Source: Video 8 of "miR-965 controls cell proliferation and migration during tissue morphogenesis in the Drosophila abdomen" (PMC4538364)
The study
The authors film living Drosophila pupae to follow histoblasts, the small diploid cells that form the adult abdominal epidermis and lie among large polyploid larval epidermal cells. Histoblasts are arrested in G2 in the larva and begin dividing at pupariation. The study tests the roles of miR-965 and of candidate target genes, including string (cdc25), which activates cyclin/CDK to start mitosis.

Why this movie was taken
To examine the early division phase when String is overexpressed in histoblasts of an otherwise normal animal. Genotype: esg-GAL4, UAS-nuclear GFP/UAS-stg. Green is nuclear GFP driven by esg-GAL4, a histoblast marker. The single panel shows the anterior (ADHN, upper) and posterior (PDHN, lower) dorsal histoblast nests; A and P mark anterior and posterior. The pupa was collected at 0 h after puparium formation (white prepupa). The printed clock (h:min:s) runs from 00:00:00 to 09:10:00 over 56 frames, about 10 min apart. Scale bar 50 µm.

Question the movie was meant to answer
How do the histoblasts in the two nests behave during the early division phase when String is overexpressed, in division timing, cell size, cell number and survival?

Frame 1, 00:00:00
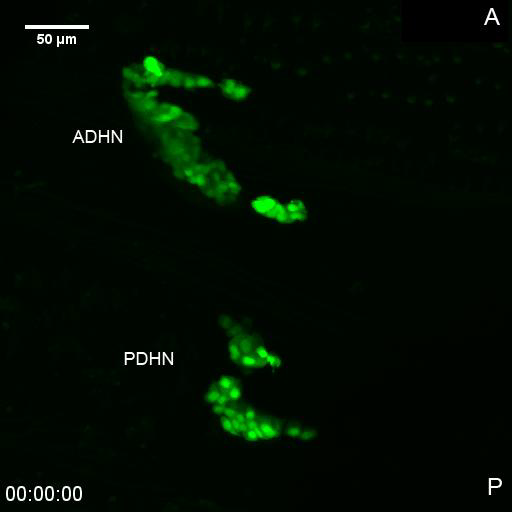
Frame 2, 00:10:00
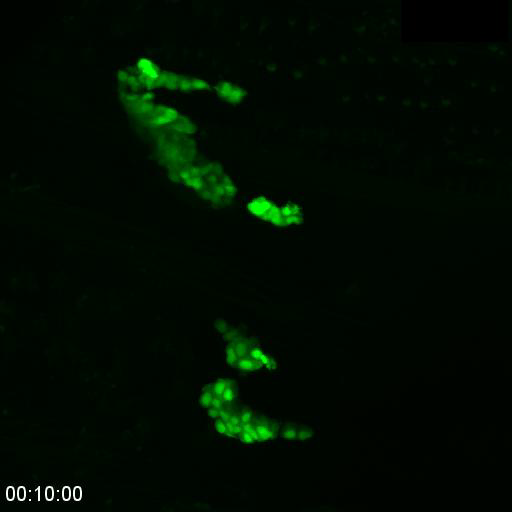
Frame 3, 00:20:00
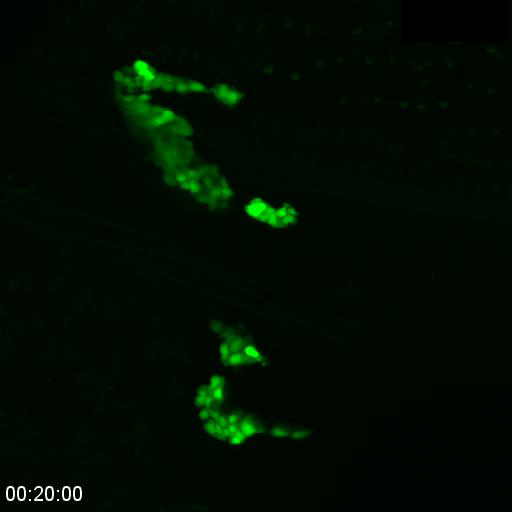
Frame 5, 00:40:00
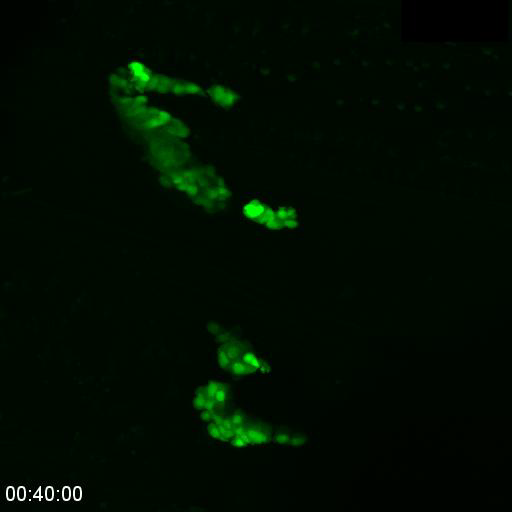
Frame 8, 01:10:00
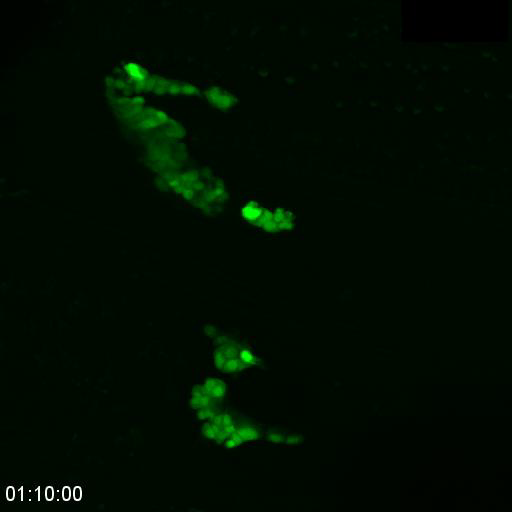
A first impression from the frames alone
The cells brightest in GFP at pupariation are the ones that later fragment. Seen in the frames: the three brightest objects at 00:00 all end as fragments or granules. The end group breaks up from about 03:40, the corner body at about 06:30-07:00, and the upper PDHN body by 07:50-09:10. Most moderately bright nuclei in the lower PDHN cluster persist. Known: the same esg-GAL4 driver makes both the GFP and String, so GFP brightness may partly report String dose. Inference: a dose threshold may separate histoblasts that tolerate forced Cdk1 activation from those that die. Two alternatives remain: the bright cells may have been condensed and dying already, which concentrates GFP, or cells at nest tips may lack survival signals from neighbours. The dim anterior ADHN also deteriorates, so dose cannot be the only factor.

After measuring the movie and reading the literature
Starting GFP brightness does not reliably predict death
In one fly pupa forced to make extra String, the three named very bright GFP bodies break up, but four of the twelve brightest spots lie in groups that persist, dim cells fade as much, and starting brightness does not predict how much signal is left.

What this movie cannot test comes first: String level and death markers were not imaged, and one animal was filmed, so a String-dose threshold is untested. The tests that could be run came out against brightness as a predictor.

Histoblasts wait in G2 through larval life and divide rapidly at pupariation; here String is forced on in them. The first reader saw that the brightest GFP bodies at 00:00 later break up.

That is true of 3 of 3 named objects, which hold 8 of the 12 brightest peaks at frame 2. It is not a rule. The other 4 of 12 lie in groups that persist, though only one nucleus could be followed to the end. Over 76 peaks, starting brightness does not predict the GFP left at frames 47-48 (rho +0.09, p = 0.45). The dim main ADHN keeps 0.18, near the end group's 0.10, while the bright corner keeps 0.34, like the persisting lower PDHN at 0.38. Retention is only a proxy: the corner fragments while keeping GFP, and one bright control region keeps 0.26 although its cells persist.

Part of the 'break-up' looks like division. GFP in the end group spreads through the cells around 03:00-03:50 and then gathers into smaller bodies, as in PDHN and control divisions. Two of the three objects already had lobes and granules in the first frames, fitting the known premature divisions that String causes in larvae. The third, the corner, stayed smooth for hours, which counts against death before filming.

In the control, bright cells of the lower ADHN and lower PDHN divide and persist. Margin groups survive in the rescue and one mutant movie. In Video 3 String is not GAL4-driven, yet fragments gather in the bright part of the ADHN, with exceptions: a bright oval persists and two dim bodies detach.

My preferred explanation, at about 55%, is uncoordinated division followed by patchy death, with GFP concentrated or superposed in compact clumps. The mechanism is inferred, and 'bright means smaller' failed as a test. Dose, position and chance remain open.

The paper reports the asynchronous division and apoptosis and shows stills of what appears to be this nest; the other figures of the String experiment do not address brightness. What is left as new is an unreplicated correspondence in three objects.

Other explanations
(a) String-dose threshold read out by GFP, about 10%. The needed test, String level per cell, cannot be run here. For: shared driver; ranks 1-7 all in objects that break up. Against: no brightness-retention relation (rho +0.09, n = 76); dim ADHN fades too; Video 3. Not excluded. (b) Nest margin or detachment, about 15%. For: 3 of 3 objects are at margins. Against: detached and margin groups survive and divide in Videos 2 and 4; it may add to String. (c) Chance and selection of conspicuous bodies, about 15%: three clipped objects in one animal. (d) GFP/GAL4 toxicity or phototoxicity, about 5%: Video 1's bright regions divide and keep much GFP (lower ADHN 0.78, lower PDHN 0.63). One bright control region, upper PDHN (p95 246), keeps only 0.26 by the box measure; by eye its cells dim yet persist and divide, which shows that GFP loss alone does not mean death.

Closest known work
PMC4538364 (opened): same movie; reports asynchronous division and apoptosis; I found no link to brightness. PMC2672598, Ninov 2009 (opened, keyword passages): nearest outside paper; String overexpression gives premature larval histoblast proliferation and autonomous mitosis, with overgrowth; no brightness-linked death in passages read. PMC6389326, Cosolo 2019 (opened, keyword passages): stg expression in undamaged wing discs induces some local apoptosis, more near wounds; different tissue, no brightness test. PMC5953539 (search abstract only): Chk1 loss gives precocious tracheoblast mitosis. What is left as new: only the unreplicated correspondence in 3 objects of one animal, which the per-peak test does not support as a rule.

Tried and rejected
Per-peak brightness versus retention: none (rho +0.09; without end group +0.22, p = 0.07; without main ADHN -0.01; without both +0.22, p = 0.19); brightness versus final local maximum +0.50, that is bright peaks tend to stay in brighter places; it may simply be regional. 'Bright means smaller blob': not supported (Video 8 +0.40, Video 1 +0.68, Video 3 +0.08; clipping and merging inflate scale). Early condensation of the corner: not measurable, clipped. Video 3 granule index: only suggestive. Control retention boxes: three regions agree with survival, one bright region loses 74% of GFP without visible death. Lineage tracking through divisions was not attempted.

